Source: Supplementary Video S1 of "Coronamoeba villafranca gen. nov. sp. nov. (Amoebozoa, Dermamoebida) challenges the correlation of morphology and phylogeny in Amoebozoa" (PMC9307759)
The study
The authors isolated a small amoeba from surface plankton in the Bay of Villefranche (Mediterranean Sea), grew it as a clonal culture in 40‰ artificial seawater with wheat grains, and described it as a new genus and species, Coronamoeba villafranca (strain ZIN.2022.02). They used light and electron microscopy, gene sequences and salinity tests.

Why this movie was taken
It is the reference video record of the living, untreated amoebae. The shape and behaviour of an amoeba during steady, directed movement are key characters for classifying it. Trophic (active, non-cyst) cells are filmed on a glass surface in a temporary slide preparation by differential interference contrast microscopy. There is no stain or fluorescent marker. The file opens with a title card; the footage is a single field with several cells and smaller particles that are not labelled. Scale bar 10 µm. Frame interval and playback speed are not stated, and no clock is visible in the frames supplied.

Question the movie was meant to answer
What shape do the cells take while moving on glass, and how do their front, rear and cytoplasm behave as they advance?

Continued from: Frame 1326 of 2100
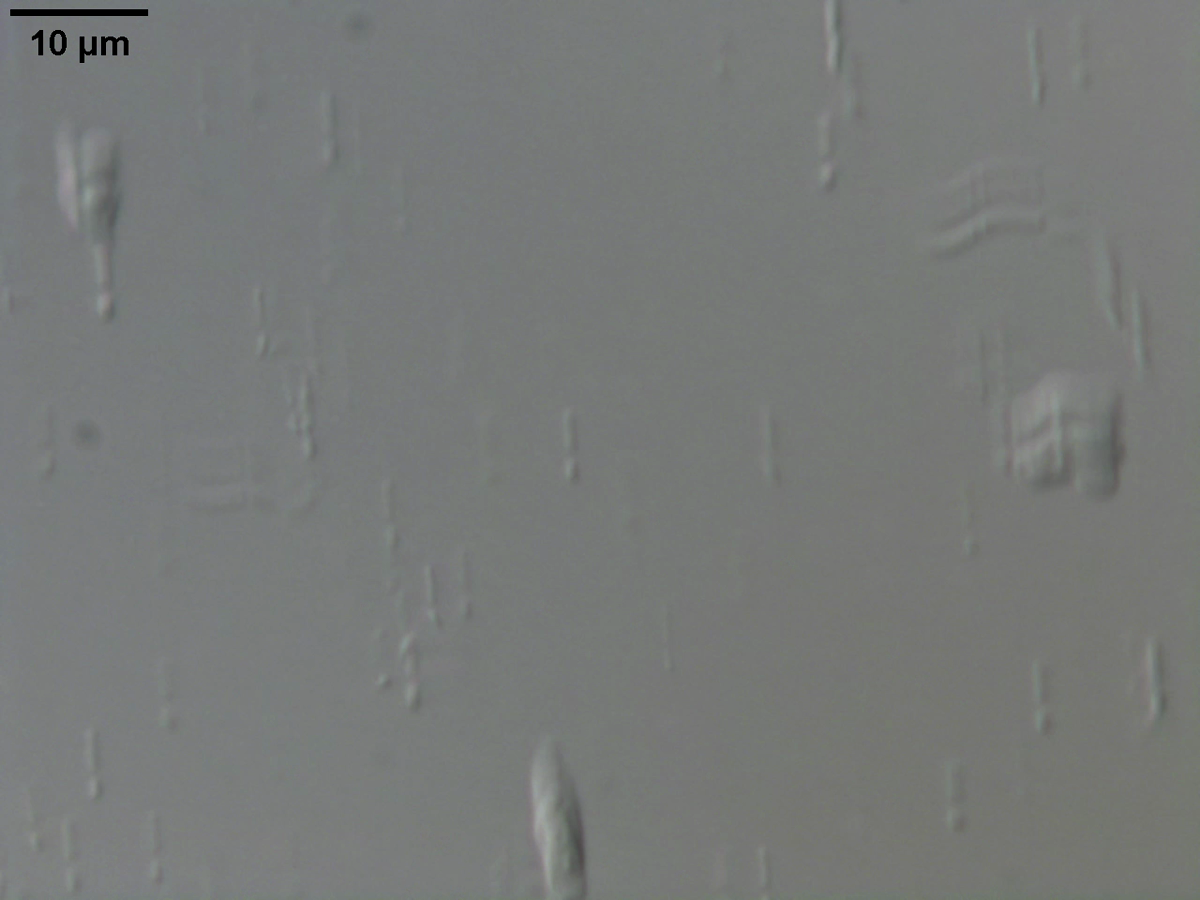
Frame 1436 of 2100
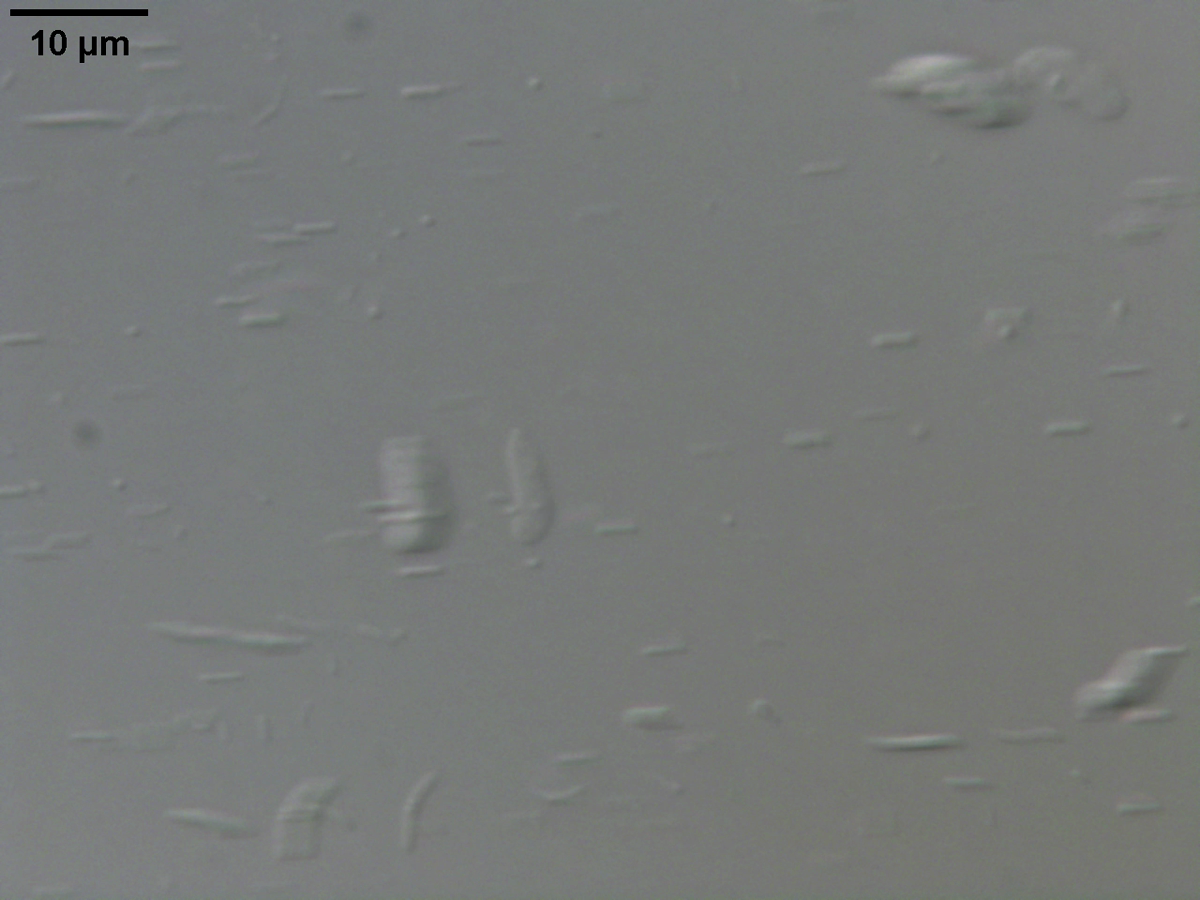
The newly arrived amoeba crawls straight ahead as a smooth tongue, its clear rounded cap leading and its narrow, knobbed rear following. While the stage is still, each end gains just under 1 µm relative to nearby bacteria, so length barely changes and retraction keeps pace with protrusion. This confirms that the knob marks its rear. The cap becomes more sharply set off from the granular body, while a refractile granule near its inner border moves forward with it. A cortical barrier or flow pattern probably keeps the cap clear.

Bacteria touch its flank, and the front passes one without visible engulfment, so contact alone does not appear to trigger feeding here.

The original central amoeba settles its divided front in a third way. Neither the outer corner nor the limb's tip takes over; a new rounded cap swells from the flank of the limb, heading back along the old axis, and a second round bud then grows from one side of that cap. Front and rear each move about 1.5 µm. The site of protrusion has shifted twice within a few seconds while the rear kept coming, though the body is still bent.

The final paired outlines are stage-motion ghosts, not cell division.

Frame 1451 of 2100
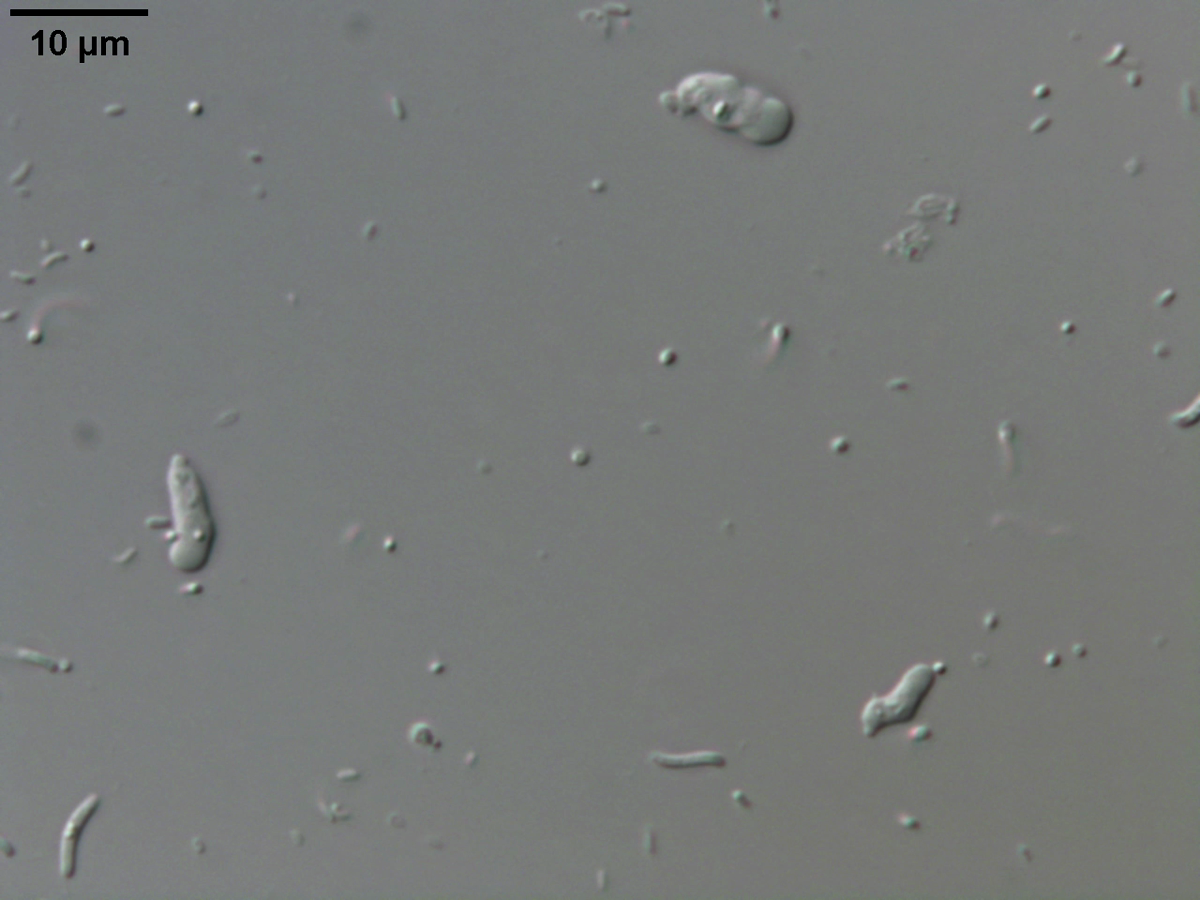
The amoebae hold the same locomotive form as before: a clear rounded cap ahead, granular cytoplasm behind and a narrow rear. None takes a measurable step in these few frames. Nearly all the displacement is stage travel, since cells and bacteria shift together. The straight crawler stays about 8.5 µm long, with the same bacteria at its flank and just ahead of its front. Its earlier paired outlines resolve into one cell, confirming that they were ghosts.

With the stage at rest, two cells show the cap's boundary clearly. In the straight crawler, a refractile granule sits at the base of a nearly hemispherical cap. In the upper amoeba, probably the former central cell, a furrow marks off the broad cap, with a large refractile inclusion behind and a lumpy knob at the rear. The same exclusion in both favours a cortical barrier, although flow could also keep granules back.

A third amoeba has its smooth end against a bacterium, with no engulfment visible. The cells' clear ends still point different ways, so no shared cue is evident.

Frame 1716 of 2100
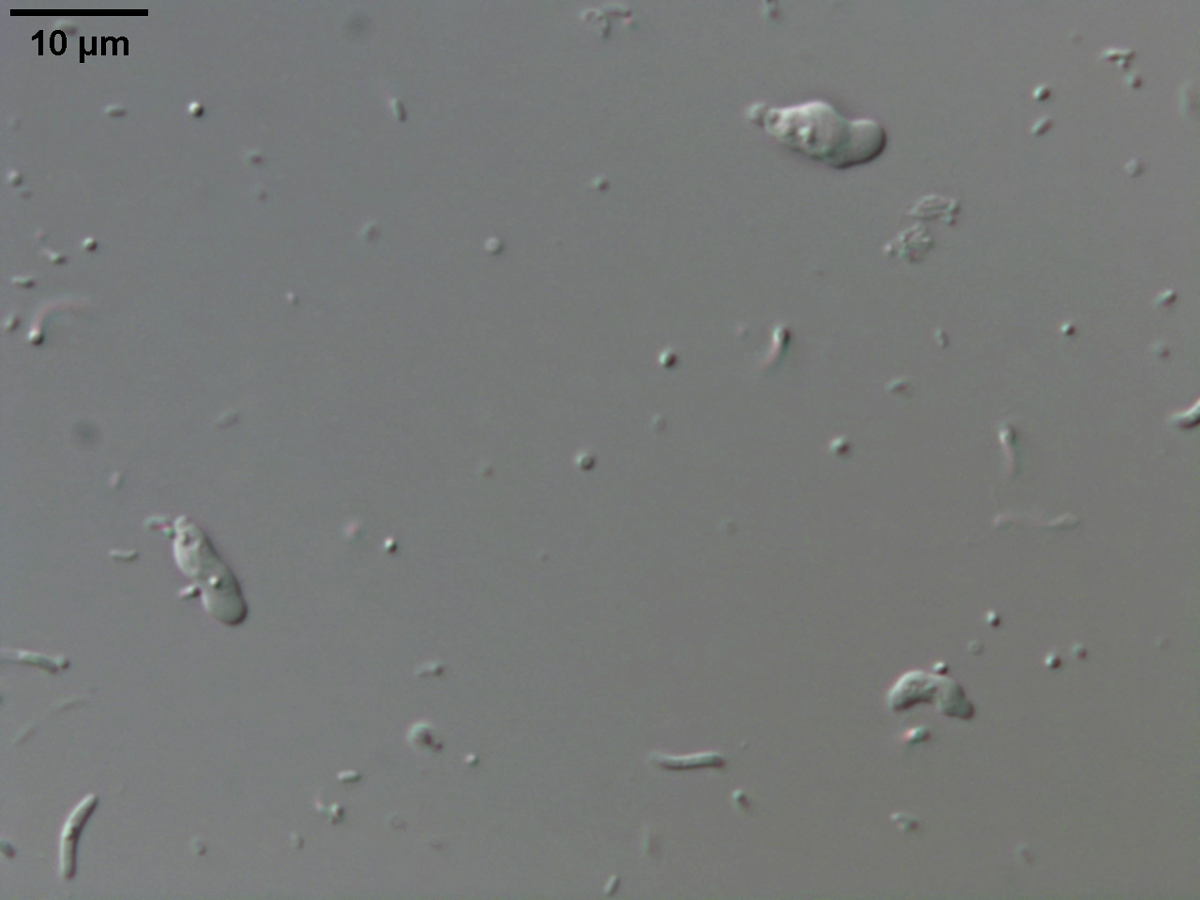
The amoebae swap one clear cap for the next while the rear keeps pace. In the uppermost cell, the furrow behind the cap fades as body and cap merge into a broad tongue. The front then splits into competing bulges, one briefly blurred, before a new notched cap leads. Front and rear each gain about 6.5 µm and its length hardly changes, as expected if steady rear contraction feeds changing sites of cortical yielding. Its rear narrows to a rounded knob.

The other two cells turn after their fronts reach a bacterium. The straight crawler buds a lobe to one side, elbows, then straightens on the new heading, leaving the bacterium at its flank. The lower cell's front bends past its bacterium and curves the body into an arch. Both bacteria stay put and uneaten. Contact may block or redirect protrusion, but the uppermost cell's front shifts without any visible contact, so turning does not require it.

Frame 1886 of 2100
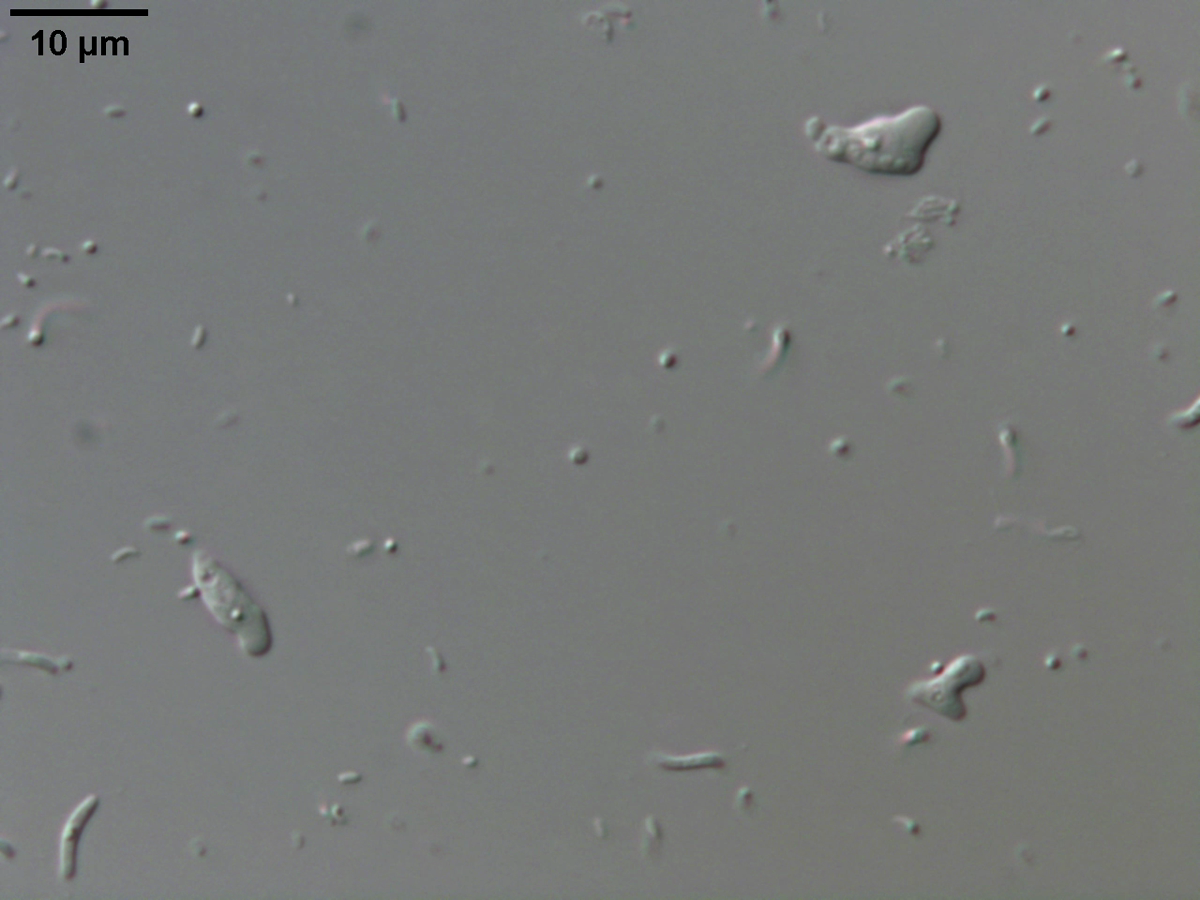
The amoebae keep a steady rear while protrusion moves between sites at the front. The lower-right cell shows this best: its arch sprouts a clear lobe from its outer bend, and as the lobe grows the old front draws back by about 1 µm. The cell becomes a lopsided Y while its tapering rear still advances about 1.3 µm, as expected if the lobes share one pressure supply. The lobe grows beside the bacterium at the bend, which stays outside, so contact does not simply block protrusion; this weakens my earlier suggestion.

The uppermost cell loses the furrow behind its cap, spreads into a broad clear front and splits it into two bulges. These briefly even out before one corner takes the lead. Front and rear each gain about 4 µm, and the rear narrows to a beaded knob.

The leftmost cell goes straight, both ends moving nearly 3 µm. Its refractile granule keeps pace behind the cap, while the flank bacterium stays in place, so the cell slides past it without taking it in.

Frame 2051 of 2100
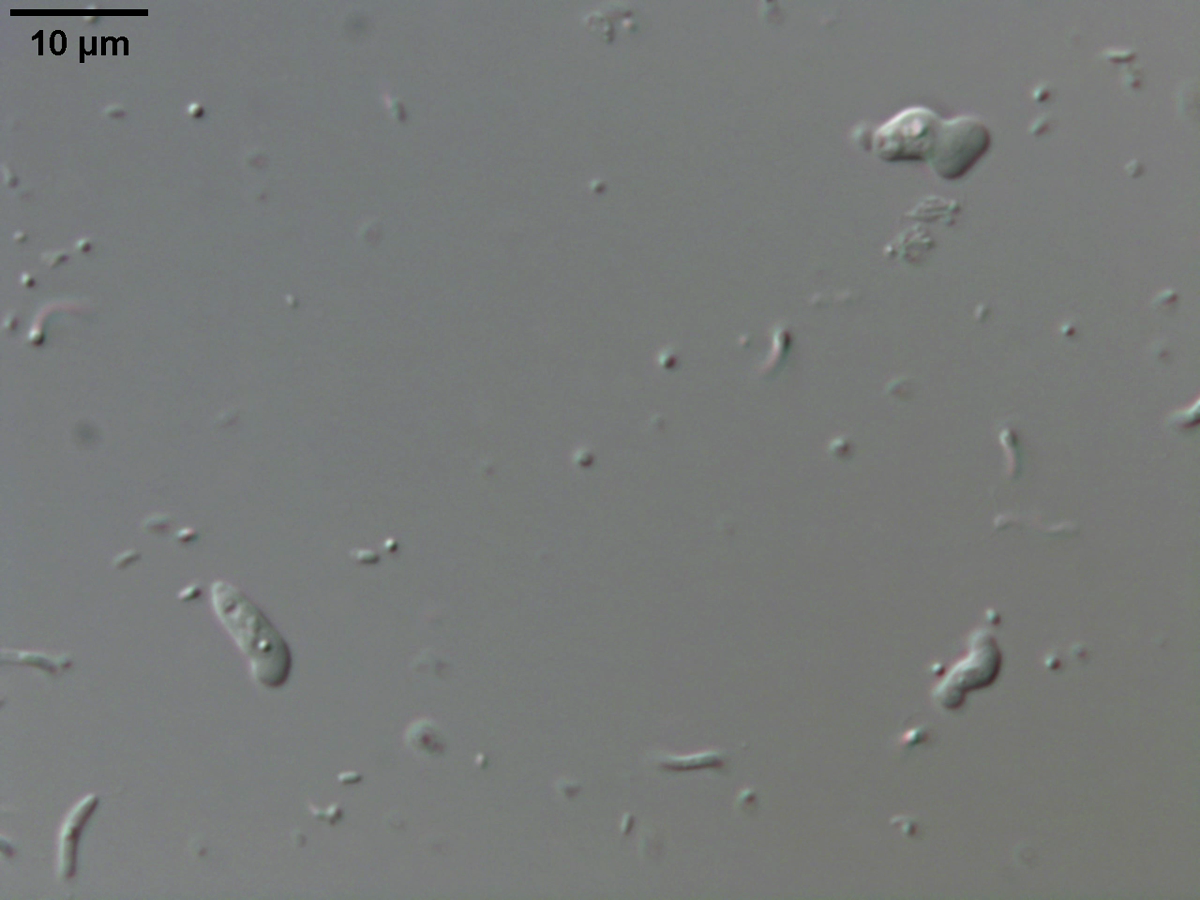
The amoebae let cap sites fail and be replaced while the rear is reeled in. In the uppermost cell, the corner I had named as leader rounds off and loses its lead. A small nub then emerges from the other side of the front and swells quickly into a round, sharply bounded lobe. It broadens into a heart-shaped clear cap joined to the body by a waist. The granules and large refractile inclusion stop at this boundary, so clear fluid probably enters first while old cortex holds organelles back, as in a bleb. Front and rear still each gain about 3.5 µm, and the rear knob persists.

The lower-right cell settles its Y-shaped contest: the old front is drawn into the rounded rear, while the new lobe extends and curves, leaving a bent rod. The bacterium at the bend stays outside.

The leftmost cell moves both ends nearly 3 µm, and its rear slides clear of the flank bacterium without leaving threads or taking it in.

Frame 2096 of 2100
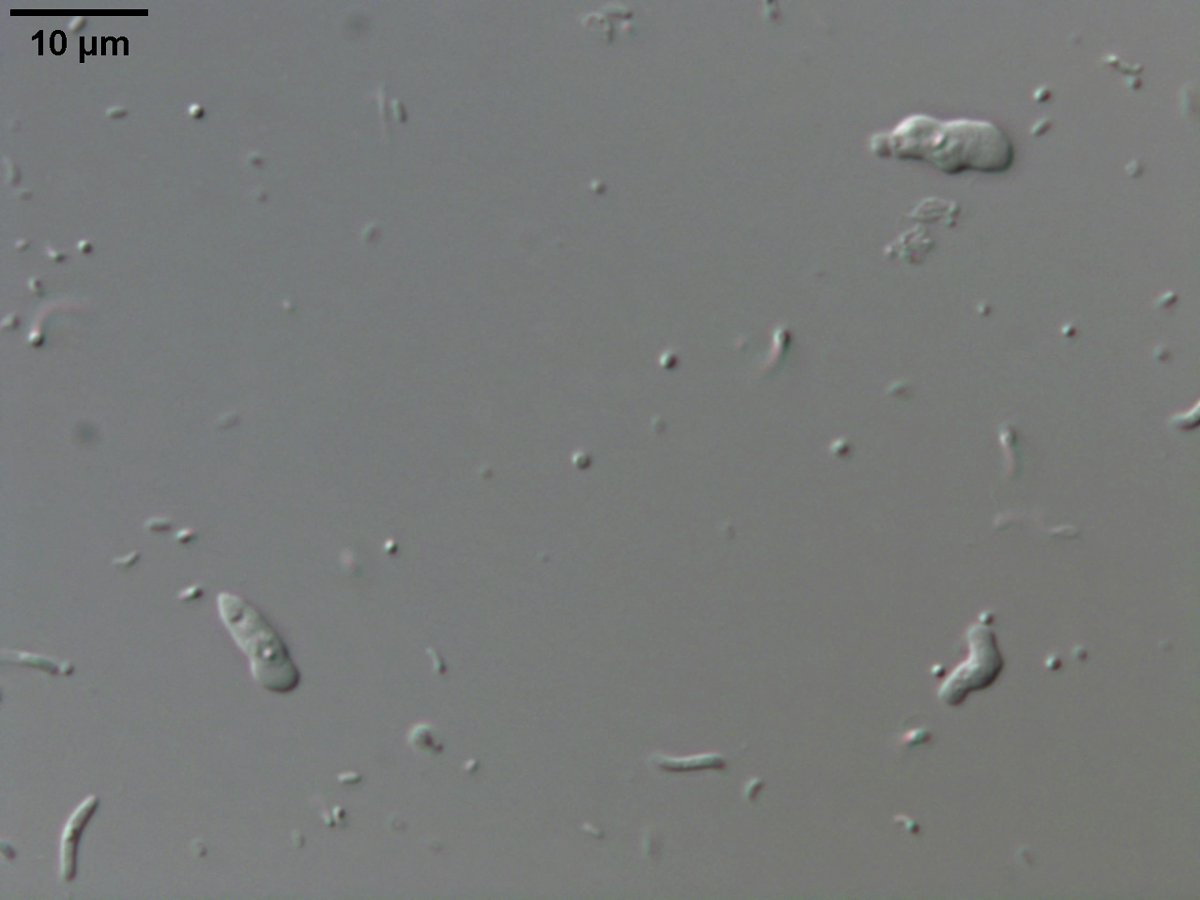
The amoebae finish by doing what they have done throughout: inflating a clear cap, then filling it. In the uppermost cell, the heart-shaped cap straightens into a broad tongue along the body axis. Its side bulge stays almost fixed relative to nearby bacteria and becomes a shoulder as the waist blurs. Small granules now appear in the former waist and shoulder, which had been clear, and the large refractile inclusion advances about 1.8 µm into the waist, about as far as the front (1.7 µm) and more than the knobbed rear (1.2 µm). Granular cytoplasm is therefore moving into the cap, as expected if the old cortical barrier is dissolving and rear contraction supplies the pressure, though DIC cannot show actomyosin directly.

The lower-right cell smooths its knobbed end, which draws in slightly, while its opposite, smooth end reaches a bacterium; no engulfment is visible. The leftmost cell moves both ends and its refractile granule by about 0.7 µm, keeping its length.

No cell leaves trailing threads, so the locomotive form is a short, changeable tongue with one dominant clear front, occasional competing lobes and a readily released, often knobbed rear.

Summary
*Coronamoeba villafranca* crawls by extending a clear, probably actin-rich front while its narrow rear is drawn in, probably by actomyosin contraction. The caption states normal speed, but without a clock I give times as frames. The cells are already polarised at frame 306, and by 441 the clear end clearly leads; around 437–447 the footage itself barely refreshes. From 581 to 1201, the central cell repeatedly swells a clear lobe, fills it with granular cytoplasm and starts another, often off-axis, so it bends and straightens. From 461 to 1291 it travels about 20 µm relative to nearby bacteria, roughly 0.6–0.7 µm/s if playback is 25–30 frames per second. At 685–689 a vacuole in the lower cell's rear knob suddenly vanishes. From 936 to 1291 the upper cell wraps its front around a bacterial cluster. Around 1291–1316 the central cell's front is shared between two bulges, then a new cap on the limb's flank takes over (1357–1433). From 1451 to 2051 caps are replaced while front and rear make similar net gains, and by 2096 granules and a large inclusion enter the newest cap. Steady rear contraction feeding shifting sites of cortical yielding would explain this, but pressure and actomyosin are not measured.

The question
The movie answers this clearly for visible form, but only partly for mechanism. Moving cells are short, changeable tongues or rods about 7–10 µm long, which become elbows, hooks or Y-shapes while turning (461, 1291, 1886). One broad, clear, rounded front usually leads, with brief competition between lobes (936, 1316, 2051). The rear narrows, often to a knob or beaded end, and advances without visible trailing threads (1201, 1716, 2096), though one cell briefly carries a short spike at its rear (1451). Granular cytoplasm stays behind a new cap, then moves into it (731, 2096). Later authors liken this species' locomotion to that of *Nolandella* and *Entamoeba* (PMC11673790). Few cells, an unstated frame interval and a single focal plane leave typical speed, thickness and adhesion uncertain.

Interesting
First, new caps often start sharply bounded and free of granules, then fill (731, 2051–2096). Old cortex may hold organelles back, as in blebs. I am confident of the sequence, moderately of the cause. Live actin and membrane labelling, with myosin or Arp2/3 inhibitors, could separate blebbing from actin-driven protrusion.

Second, lobes seem to compete for one supply: an old front withdraws as another grows (1886), a stalled corner can push out again (1306), and the leftmost cell refills a nearly collapsed side lobe while its main front draws back (1201–1291). This suggests shared pressure; confidence is moderate, as focus also changed near 1291. Tracking cell volume and granule flow, or locally relaxing the cortex, would test it.

Third, cells mostly touch and slide past single bacteria without visible engulfment (1436–2051), yet the upper cell closes a cup around a cluster (936–1291) before leaving view. Contact may lead to feeding only with some bacteria or in some cells. I am confident about the wrapping, not about uptake. Offering labelled bacteria of several species to starved and fed cells would test this.

Fourth, the vanishing rear vacuole (685–689) suggests discharge at the rear, seen only once. Egestion of labelled food, or a change of discharge rate with salinity, would tell waste from water.

